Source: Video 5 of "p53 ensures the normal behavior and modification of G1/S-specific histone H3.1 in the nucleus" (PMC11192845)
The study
The authors use cultured human cells to ask whether p53 affects where the histone H3.1 is found in the nucleus and how it is modified around the G1/S phase of the cell cycle.

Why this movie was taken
It is one of a set of photobleaching (FRAP) movies made with and without p53 QM. The cells are H1299, a human cancer line lacking p53, here made to express p53 QM, a p53 with four mutations in its transactivation domain. The gene for Dronpa, a fluorescent protein with reversible photobleaching/photoactivation, was inserted at the end of the HIST1H3A gene, so green reports H3.1-Dronpa. Cells were blocked with thymidine. Nuclear fluorescence was bleached for 0.5 s with a 488-nm laser at full power; the caption ties the bleaching to frames 1, 2 and 3. Confocal images were then taken every 5 min for 2–3 h. Single panel, 31 frames, no printed clock or scale bar. The movie represents nucleus #2 of the figure; which nucleus in the field this is, is not labelled.

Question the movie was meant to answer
After bleaching, does the H3.1-Dronpa signal in the nucleus change over time, and if so, where?

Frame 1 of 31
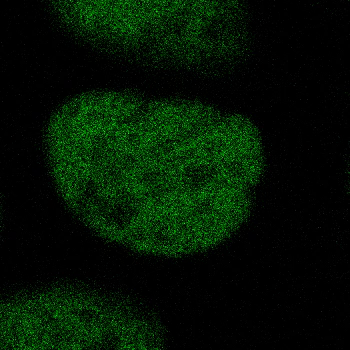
These H1299 nuclei carry H3.1-Dronpa made from the cell's own HIST1H3A gene, so the signal reports one tagged share of H3.1, both wrapped into nucleosomes and free. In other work, H3.1 is the replication-coupled H3: the chaperone CAF-1 deposits it with H4 behind replication forks, and once in chromatin it exchanges very slowly, while the small chaperone-bound pool diffuses within seconds. Thymidine starves cells of dCTP and holds them near G1/S, so little new deposition is expected. Bleaching therefore asks whether H3.1 stays put or moves over hours, here with p53 QM, whose transactivation domain is disabled. Because Dronpa can switch back on, returning signal alone would not prove that histones moved.

The central nucleus is in interphase: H3.1 fills it as decondensed chromatin, with no mitotic chromosomes, and the cytoplasm is almost empty, as expected for a histone imported soon after synthesis. The chromatin is only mildly uneven, with slightly denser H3.1 along parts of the periphery and a few poorly labelled pockets inside, probably nucleoli. Two neighbouring nuclei, partly in view, look similar. No sharply bounded bleached zone is visible, so this probably is the starting distribution, although the caption links bleaching to frames 1–3.

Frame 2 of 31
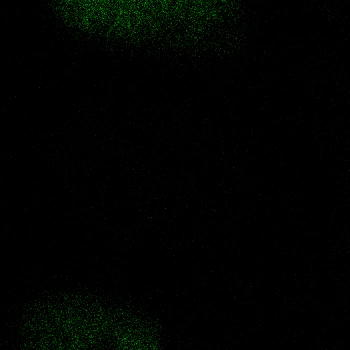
The 488-nm pulse has silenced almost all the Dronpa in the central nucleus, without implying that any H3.1 has left. Absorbed light either drives the chromophore into its reversible dark state or destroys it, while the histones presumably remain in their nucleosomes. H3.1-Dronpa signal falls to near background from one edge of the nucleus to the other, including the periphery, which confirms frame 1 as the pre-bleach state.

The neighbouring nuclei keep part of their signal but dim, most clearly on the sides facing the target, probably because they caught the fringe of the bleaching light. They are therefore imperfect unbleached controls.

My first note framed this as a test of whether H3.1 moves, but with no bright region left in this plane, exchange between nuclear regions cannot be followed simply. Later signal could come from newly made, imported H3.1-Dronpa, from Dronpa switching back on, or from any unbleached molecules above or below the plane.

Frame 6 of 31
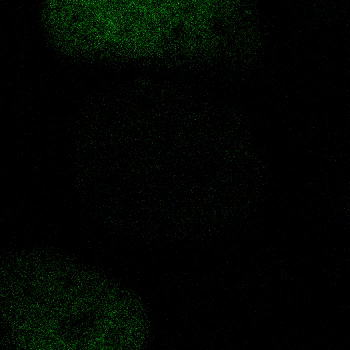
The bleached nucleus is slowly regaining a trace of H3.1-Dronpa signal. It stays dark through frame 3, then a faint haze from frame 4 onward redraws its outline by frame 6, roughly 15 min later at the stated interval. The haze is spread across the nucleus, without a convincing focus or an advancing front, so nothing yet singles out a preferred chromatin region.

The neighbouring nuclei regain signal too, including parts of the dimmed sides facing the target, and the lower one now shows an unlabelled pocket, probably a nucleolus. Both also shift position, so a change of focal plane may contribute.

This shared rise makes Dronpa switching back on, or a focus change, at least as likely as histone exchange. New H3.1 synthesis is a weaker explanation: in other work, blocking replication destabilises histone mRNA, and new Dronpa needs time to mature. Most of the tagged H3.1 remains invisible, so the frames cannot show whether it has moved.

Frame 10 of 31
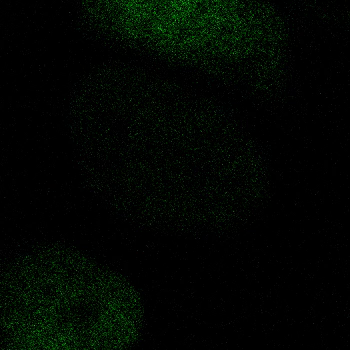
The bleached nucleus keeps regaining H3.1-Dronpa signal slowly and broadly, so that about 35 min after the pulse its whole outline is readable at roughly 8% of the starting brightness. The gain is gradual, frame by frame, from 6 to 10 and appears in the interior and near the edge alike. A few weaker patches inside may be nucleoli emerging, but they are close to the noise.

A spatially even return fits Dronpa molecules switching back on where their histones already sit. In other work, Dronpa's dark state is long-lived and relaxes over many hours, so this return would be rather quick for spontaneous relaxation alone; warmth, the cellular setting or the scanning light could speed it. Redistribution of a small mobile or newly made H3.1 pool could also look even, and is not excluded.

The nuclei themselves move: the target becomes a more slanted oval while the upper neighbour slides and tilts alongside it, and that neighbour's dimmed flank brightens. The lower neighbour fluctuates, dimmer around frames 8–9 and brighter at frame 10, so focus probably still affects it.

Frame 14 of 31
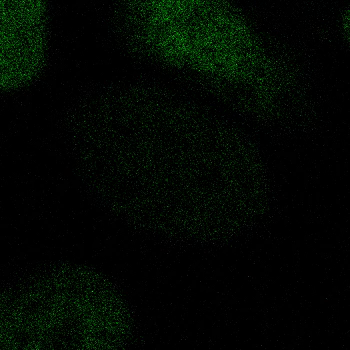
The bleached nucleus goes on regaining H3.1-Dronpa signal and holds roughly 13% of its starting brightness about 55 min after the pulse, up from 8% at frame 10. The rise is weak to the eye but comes in every frame, spreading through the interior with no rim or focus of recovery, while a few poorly labelled pockets, probably nucleoli, become traceable. Most of the tagged histone is still dark, so rapid import of new H3.1-Dronpa looks unlikely, while slow switching-on of Dronpa in place still fits.

The upper neighbour says little about H3.1 mobility. As more of it comes into view, it still has a bright body and a dim flank and tail facing the target. Fringe bleaching probably deepened that gradient, and its survival would fit chromatin-bound H3.1, but that end was already dimmer before the pulse, so tilt or thinning could explain it too.

A bright, evenly labelled nucleus enters beside it from frame 13, probably having escaped the pulse. The nuclei share some downward drift but also move relative to one another, so the thymidine-treated cells apparently remain motile.

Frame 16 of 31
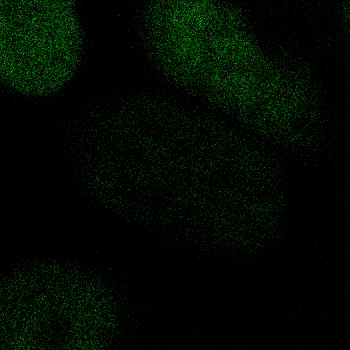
The bleached nucleus gains a little more H3.1-Dronpa signal over these 10 minutes, reaching roughly 15% of its starting brightness about 65 min after the pulse, so most of its tagged histone is still dark. The faint signal spans the interior without a lasting rim or focus, and poorly labelled pockets stay visible inside. Its outline shifts along the upper neighbour, probably through cell movement, crowding or tilt, so slightly stronger patches near its ends need not mean local histone deposition.

The upper neighbour changes more: its dim tail brightens through frames 15 and 16 while the nucleus slides and turns, and its gradient becomes shallower. Chromatin-bound H3.1 would be expected to exchange far more slowly than this, so more of the tail entering focus is the likelier cause, with some Dronpa switching back on possible. That makes the gradient still weaker evidence on whether H3.1 mixes.

The newly entered nucleus remains bright and evenly labelled as more of it appears, which shows that imaging alone has not darkened every nucleus.

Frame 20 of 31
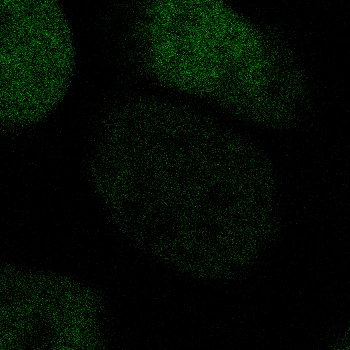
The bleached nucleus continues its slow gain of H3.1-Dronpa signal, reaching roughly 18% of the starting brightness about 85 min after the pulse. The signal is easier to see across the whole nucleus by frame 20, with a few weaker pockets, probably nucleoli, and no lasting rim or focus. That pattern still fits Dronpa switching back on in chromatin that stays put; a slow, even supply of mobile or new H3.1 would look similar. The nucleus also becomes shorter and rounder, probably through turning or a change in the plane sampled, but its profile does not shrink, so crowding of the same signal cannot explain the gain. The bright nucleus beside it keeps a steady signal, which argues against a general brightening of the image.

The upper neighbour supports the focus explanation from my last note: its tail dims again from frame 17, stands apart from the bright body by a sharp step at frame 19, then partly brightens at frame 20. Chromatin-bound H3.1 would not be expected to leave and return within minutes. The step may be a fold, a preserved bleach boundary or two overlapping nuclei, so this gradient cannot measure H3.1 mobility.

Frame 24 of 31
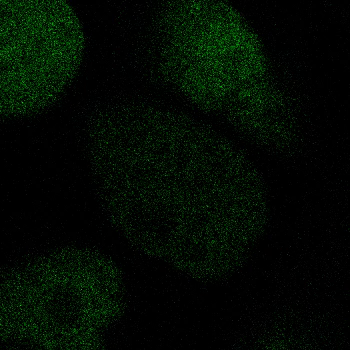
The bleached nucleus keeps regaining H3.1-Dronpa signal, from roughly 18% of the starting brightness at frame 20 to 21–22% about 105 min after the pulse. The rise is as steady as before and too slow to catch by eye between neighbouring frames, while the bright unbleached-looking nucleus nearby stays level. What becomes clearer is a poorly labelled pocket near its lower edge that persists from frame 21 to 24, probably a nucleolus. The returned signal thus roughly follows the expected chromatin pattern, which fits Dronpa switching back on in nucleosomes that stay put, although H3.1 newly incorporated throughout the chromatin would look the same. There is still no lasting rim or focus of recovery.

The neighbours keep moving in and out of the plane. The upper one's tail brightens at frames 22–23, briefly showing a small unlabelled pocket, then narrows and dims by frame 24. A nucleus entering at the lower corner fades to haze after frame 21. The lower neighbour slides further into view around its own clear pocket, probably a nucleolus. Brief brightness changes in the neighbours therefore remain poor evidence for histone exchange.

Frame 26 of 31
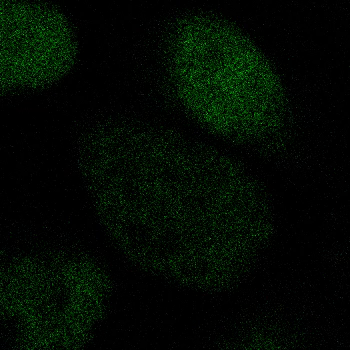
The bleached nucleus gains a little more H3.1-Dronpa signal, reaching roughly 23% of its starting brightness just under two hours after the pulse, so most of its tagged histone remains dark. The signal stays spread through the interior, without a rim or focus, while the outline drifts and broadens. The poorly labelled area near its lower edge is still traceable, consistent with a nucleolus in chromatin that has kept its overall layout. Slow switching-on of Dronpa in place therefore still fits, without excluding an even supply of mobile H3.1.

The upper neighbour slides further into view, and its bright body advances over the place where the dim tail lay, leaving only a thin fringe by frame 26. Bound H3.1 would hardly fill that region within 10 minutes, so tilt, refolding or one nucleus passing over another is likelier. The lower neighbour also changes profile, its round pocket becoming a narrower cleft, probably through a different plane or a nuclear fold.

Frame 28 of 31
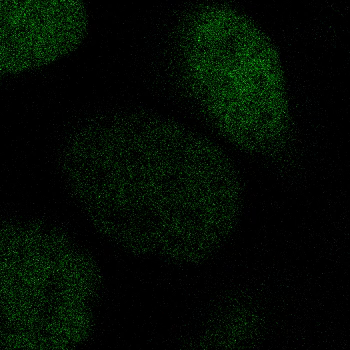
The bleached nucleus reaches roughly 26% of its starting H3.1-Dronpa brightness about 125 min after the pulse, a further small, broadly spread gain. Its outline becomes more compact and rounded while the signal stays throughout the interior, with a weaker area still visible toward the lower edge. No rim or focus of recovery accompanies this change of shape, so it probably reflects turning or a different plane rather than histone deposition; the smaller profile may itself add a little to the brightness. Most of the tagged H3.1 is still dark, which limits how much bright replacement can have been supplied, but does not show that the dark H3.1 is immobile.

The lower neighbour supports the plane or fold explanation from my last note: its cleft and edge notch largely fill in by frame 28, faster than expected from H3.1 entering chromatin. The upper neighbour turns and narrows without losing its bright body, and a faint nucleus returns at the lower edge. The nuclei partly shift together, but also move relative to one another.

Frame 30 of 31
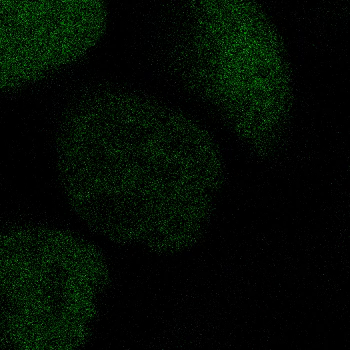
The bleached nucleus still has most of its H3.1-Dronpa dark about 135 min after the pulse, although the signal, spread through its whole interior, has climbed to roughly 28% of the start. It rounds up and shows shallow notches at its lower and side edges, while poorly labelled areas inside, probably nucleoli, become fainter. Single frames can stall, as frame 29 does, but no rim or focus of recovery appears.

The gain so far has been close to a straight line since frame 4, without levelling off. Slow switching-on of Dronpa from a large dark store would behave this way, and so would a steady supply of new H3.1. A small mobile pool that soon equilibrates is less likely, because it should have reached a plateau. Each 488-nm scan may switch some Dronpa off again, but evidently not enough to stop the return.

The upper neighbour's dim flank facing the target widens again, the lower neighbour's inner pocket reappears, and the faint nucleus at the lower edge vanishes. Such reversals within 10 minutes again point to tilt or focus, not H3.1 exchange.

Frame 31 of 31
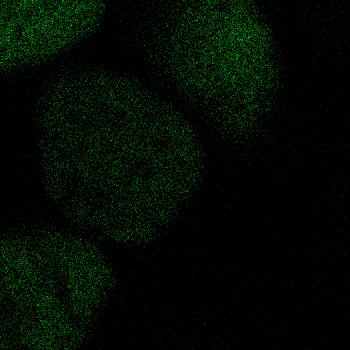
The bleached nucleus ends the movie, about 140 min after the pulse, at roughly 30% of its starting H3.1-Dronpa brightness and apparently still rising. The signal fills the interior without a rim or focus of recovery. The edge notches have smoothed out as the nucleus shifts, so they were probably a passing fold or a different plane, which may also colour the last small step.

The upper neighbour's flank facing the target brightens and grades more gently into its body, while the lower neighbour's pocket opens into a cleft. Both have changed this way before, again pointing to tilt or focus.

Overall, H3.1-Dronpa signal returned steadily, partially and throughout the nucleus. That is compatible with largely stable, chromatin-bound H3.1 whose Dronpa slowly switches back on, but a steady supply of new H3.1 would also rise this way, and whole-nucleus bleaching leaves mobility unresolved. Any effect of p53 QM requires the companion movies.

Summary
Chromatin in these thymidine-treated H1299 cells carries H3.1-Dronpa throughout the nucleus. In other work, H3.1 enters chromatin mainly behind replication forks and then stays for hours, so a replication block should limit new deposition. Before bleaching (frame 1), tagged H3.1 filled the central interphase nucleus, sparing pockets that are probably nucleoli. By frame 2 the pulse had silenced about 99% of its Dronpa signal, presumably leaving the histones in place, and neighbouring nuclei dimmed partially. Faint signal appeared from frame 4 and then rose almost in a straight line: to roughly 8% of the start at frame 10 (about 35 min), 18% at frame 20 (about 85 min) and 30% at frame 31 (about 140 min), with no sign of levelling off. The steadiness fits slow switching-on from a large dark store, or a steady supply of new H3.1, better than a small mobile pool that soon equilibrates. The nuclei also moved and changed profile throughout.

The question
Yes, the H3.1-Dronpa signal changes after bleaching: it returns slowly and partially throughout the nuclear interior, without a lasting rim, focus or advancing front. Frames 1 and 2 show the loss, and frames 4–31 the steady return. A bright nucleus nearby keeps a level signal from about frame 15 onward, so the rise is not a general brightening. The movie answers when and where signal returns, but answers whether H3.1 moves only partly. The whole nucleus was darkened in this plane, so switching-on in place, new import and mixing from other planes look alike. In the companion movies, nuclei without p53 had regained roughly 17–31% after two hours or slightly more, and other p53 QM nuclei roughly 20–30%. These few, overlapping values do not establish a p53 QM effect on the return.

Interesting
1. The returning signal leaves pockets unlabelled, clearest around frames 21–28, so it may follow existing chromatin around nucleoli. This could mean Dronpa switching on in unmoved nucleosomes. I am fairly confident of the pockets, less so of the cause; the nucleus turns too much to match them one by one to those before bleaching. Fixed cells given the same pulse would show the return without histone movement; reactivation at 405 nm in live cells would separate dark from destroyed Dronpa.

2. The target nucleus turns from a broad, indented oval into a rounder profile about 30% smaller in area and moves relative to its neighbours. Cell migration, nuclear rotation or rounding could explain this. The movement is certain, a true shape change is not. The smaller profile cannot explain the recovery, because total signal in the profile also rises, to roughly a fifth of the start. Z-stacks with a DNA dye and untreated, unbleached controls would test it.

3. The upper neighbour shows a bright body and dim flank that reverse repeatedly. They could be a preserved bleach boundary, a fold or overlapping nuclei; I favour tilt or focus, partly because that end was already dimmer before the pulse. Bleaching half a nucleus and imaging in 3D would test whether H3.1 keeps such a boundary.

